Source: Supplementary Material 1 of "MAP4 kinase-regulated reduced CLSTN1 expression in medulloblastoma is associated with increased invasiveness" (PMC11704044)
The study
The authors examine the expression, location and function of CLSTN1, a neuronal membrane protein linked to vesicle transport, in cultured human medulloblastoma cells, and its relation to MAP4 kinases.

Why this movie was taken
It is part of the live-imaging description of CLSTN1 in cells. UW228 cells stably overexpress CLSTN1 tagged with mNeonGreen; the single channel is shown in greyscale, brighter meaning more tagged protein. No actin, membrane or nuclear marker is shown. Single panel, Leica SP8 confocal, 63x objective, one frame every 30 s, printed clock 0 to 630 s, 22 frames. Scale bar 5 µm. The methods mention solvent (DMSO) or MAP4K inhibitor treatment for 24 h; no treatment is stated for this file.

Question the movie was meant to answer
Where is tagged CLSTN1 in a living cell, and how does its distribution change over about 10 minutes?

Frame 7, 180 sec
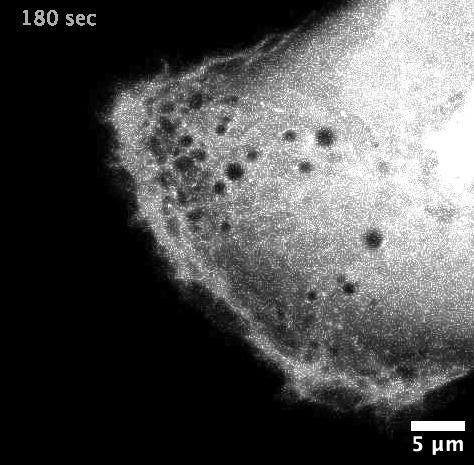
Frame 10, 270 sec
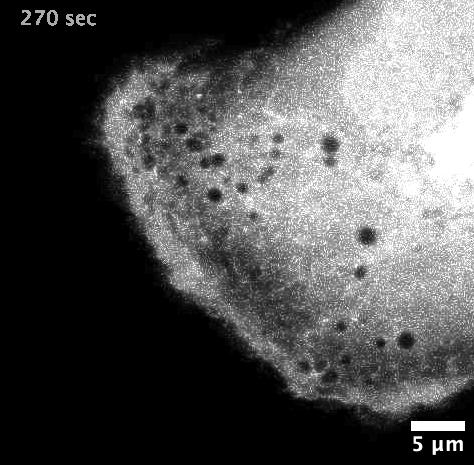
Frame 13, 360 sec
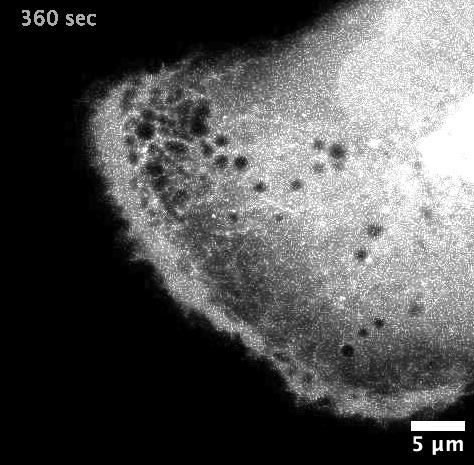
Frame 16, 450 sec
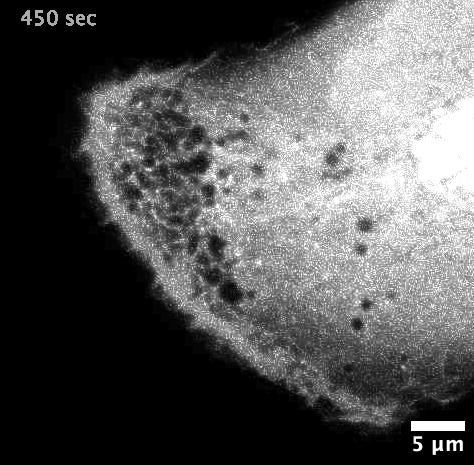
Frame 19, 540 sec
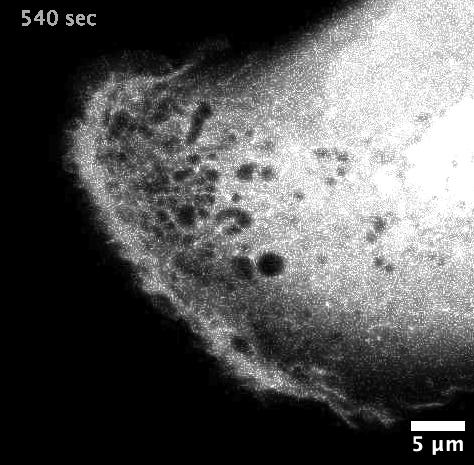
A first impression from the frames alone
Compartment formation spreads along the margin from corner to left edge instead of switching on everywhere. Seen: at 300 s the corner holds scattered CLSTN1-free compartments. A dense pack fills it at 330-390 s. At 420 s a separate new cluster appears behind the left edge, and by 480-510 s the two form one continuous belt. Earlier bursts lay behind the left edge (60-120 s) and the lower edge (210-300 s), so the left edge is active twice, roughly 5-6 min apart. The focal level looks stable through 360-510 s. Established: excitable Ras/PI3K/actin waves template macropinocytic cups in other cells. Inference: a laterally moving wave of ruffling, with a local recovery time, may pattern fluid uptake along this front. With only one repeat, periodicity is not established.

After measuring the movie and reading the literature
Dark vesicles fill a cell front in patches
In one tumour cell, filmed once, dark vesicles pack an upper corner of the cell front and then the adjoining edge, but the film cannot tell a travelling wave from separate local bursts and shows no repeating cycle.

What is missing comes first. The claim of a travelling wave needs an onset order that beats chance, repeats in other cells, and an actin or signalling marker. The count-based order test came out against it, the area-based order was not tested, and neither repeats nor markers are available. This is one sequence in one cell.

The sequence itself is real. Counting dark blobs behind the edge, the corner peaks at frame 14 and the left edge rises from 4 to 16 blobs at frame 15; the jump appears at all three thresholds, as 8 to 18, 4 to 16 and 0 to 11. One belt follows at frames 16-18. The belt total rises from 12 to 30 over frames 13-15.

Whether it spreads is unresolved. Onset against position gives r = 0.51, p = 0.12; the corner-to-left lag gives p = 0.28, and the stretch nearest the left edge on the corner side rises last. That favours separate bursts. Against that reading, the jump rests on two of three left-edge bins, and dark area climbs over several frames, with peaks partly ordered from corner to edge. I therefore cannot call the onset simultaneous. The corner also held 5-9 blobs throughout frames 1-12.

Focus is only partly excluded. Golgi brightness and saturation are smooth over frames 11-18 but step at frames 2-3 and 18-19. Tail-tip counts fall as the left edge jumps, yet rise at frames 12-14 and 17-20, so the tail is not a clean control.

A 5-6 min recovery time is not testable. There are two left-edge events, one beside a focus or gain step, and Fig. 4A labels what matches frame 12 as 165 sec where the movie says 330 s.

The best reading is patchy uptake of macropinosome-like vesicles. Open cups before vesicles are seen by eye in the first event only; for the second, rim brightness gave no precursor. Fluid content, ruffle origin and signalling are inferred.

Five other movies were opened but none was measured for edge order, and three show this same cell. Tip clusters change in two.

The paper reports these compartments as large endocytic vesicles without fluorescence and shows a still, not their order. The nearest opened work shows one ruffling area making several macropinosomes; dorsal ruffles can travel as waves. What remains is a single, untested example of order along an edge. Imaging actin, PIP3 and dextran every 2-5 s in thin stacks, in several cells, would decide.

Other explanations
1. Laterally travelling wave of uptake (about 25%). For: corner leads left edge; r = 0.51 in the expected direction; partly ordered area peaks, frame 15 at 6-9 um to frame 17 at 18-21 um, about 12 um in two intervals or 0.2 um/s on the printed clock (arithmetic, untested). Against: p = 0.12 and 0.28, 12-15 um peaks late, count jump in one frame. Few bins and 30 s sampling give little power. 
2. Transport from corner to left edge, or splitting or growth of existing compartments (about 10%). For: 6 of 16 are within 2 um of a frame-14 corner-side blob; all are within 2 um of some blob. Against: 8 of 16 are more than 4 um from the corner pack; both count and area rise; corner falls only 12 to 10. Not tracked. 
3. Focus, gain or local height change (about 10%). For: single plane; steps at frames 2-3 and 18-19; tail-tip counts also rise 12 to 18 at frames 12-14 and 15 to 24 at frames 17-20. Against: Golgi and saturation are smooth over frames 11-18; tail counts fall 18 to 11 as the left edge jumps. The tail detections were not checked by eye. 
4. Local recovery time of 5-6 min: 2 events, one beside a focus or gain step, clock uncertain; not testable.

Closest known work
Nearest opened: PMC8355319 (passages). Ruffles expand laterally, a single ruffle area makes multiple macropinosomes, most form where adjacent ruffles collide. Same: clusters of vesicles from one region. Differs: macrophages, light sheet, PI3K marker. 
PMC5902610 (opened, passages): recurrent travelling waves of circular dorsal ruffles under RAB35, linked to macropinocytosis. Same: proposed travel and recurrence. Differs: fibroblasts, dorsal actin rings, actin marker. 
PMC8236918 (opened, passages): peripheral macropinocytic cups, actin lifetime about 92 s with CYRI-A and 212 s without. Differs: no order along the edge in the passages read. 
Abstract only: PMC5481797, PMC4289068, PMC6413885, on propagating ruffle or cortical waves. 
Left as new: only the order corner then left edge in 1 medulloblastoma cell; no paper with it was found in searches limited to titles and abstracts.

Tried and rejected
Ring-contrast and solidity filter dropped packed compartments; its angular area peaks also drift partly in order (frame 13 near the corner, 16-18 further down, but 15 at 20-30 degrees). Unfiltered mask marked dim lower-edge areas. h-minima undercounted packed regions. Blob detector follows most visible compartments but misses very large ones. Rim brightness: noisy, no clear precursor. Sharpness index: flat even at the visible focus or gain steps, so not used as proof of focus. A permutation test of area-peak order was not run, a gap that favours neither reading. Six other-movie and figure checks not made are listed under repeats and source paper.

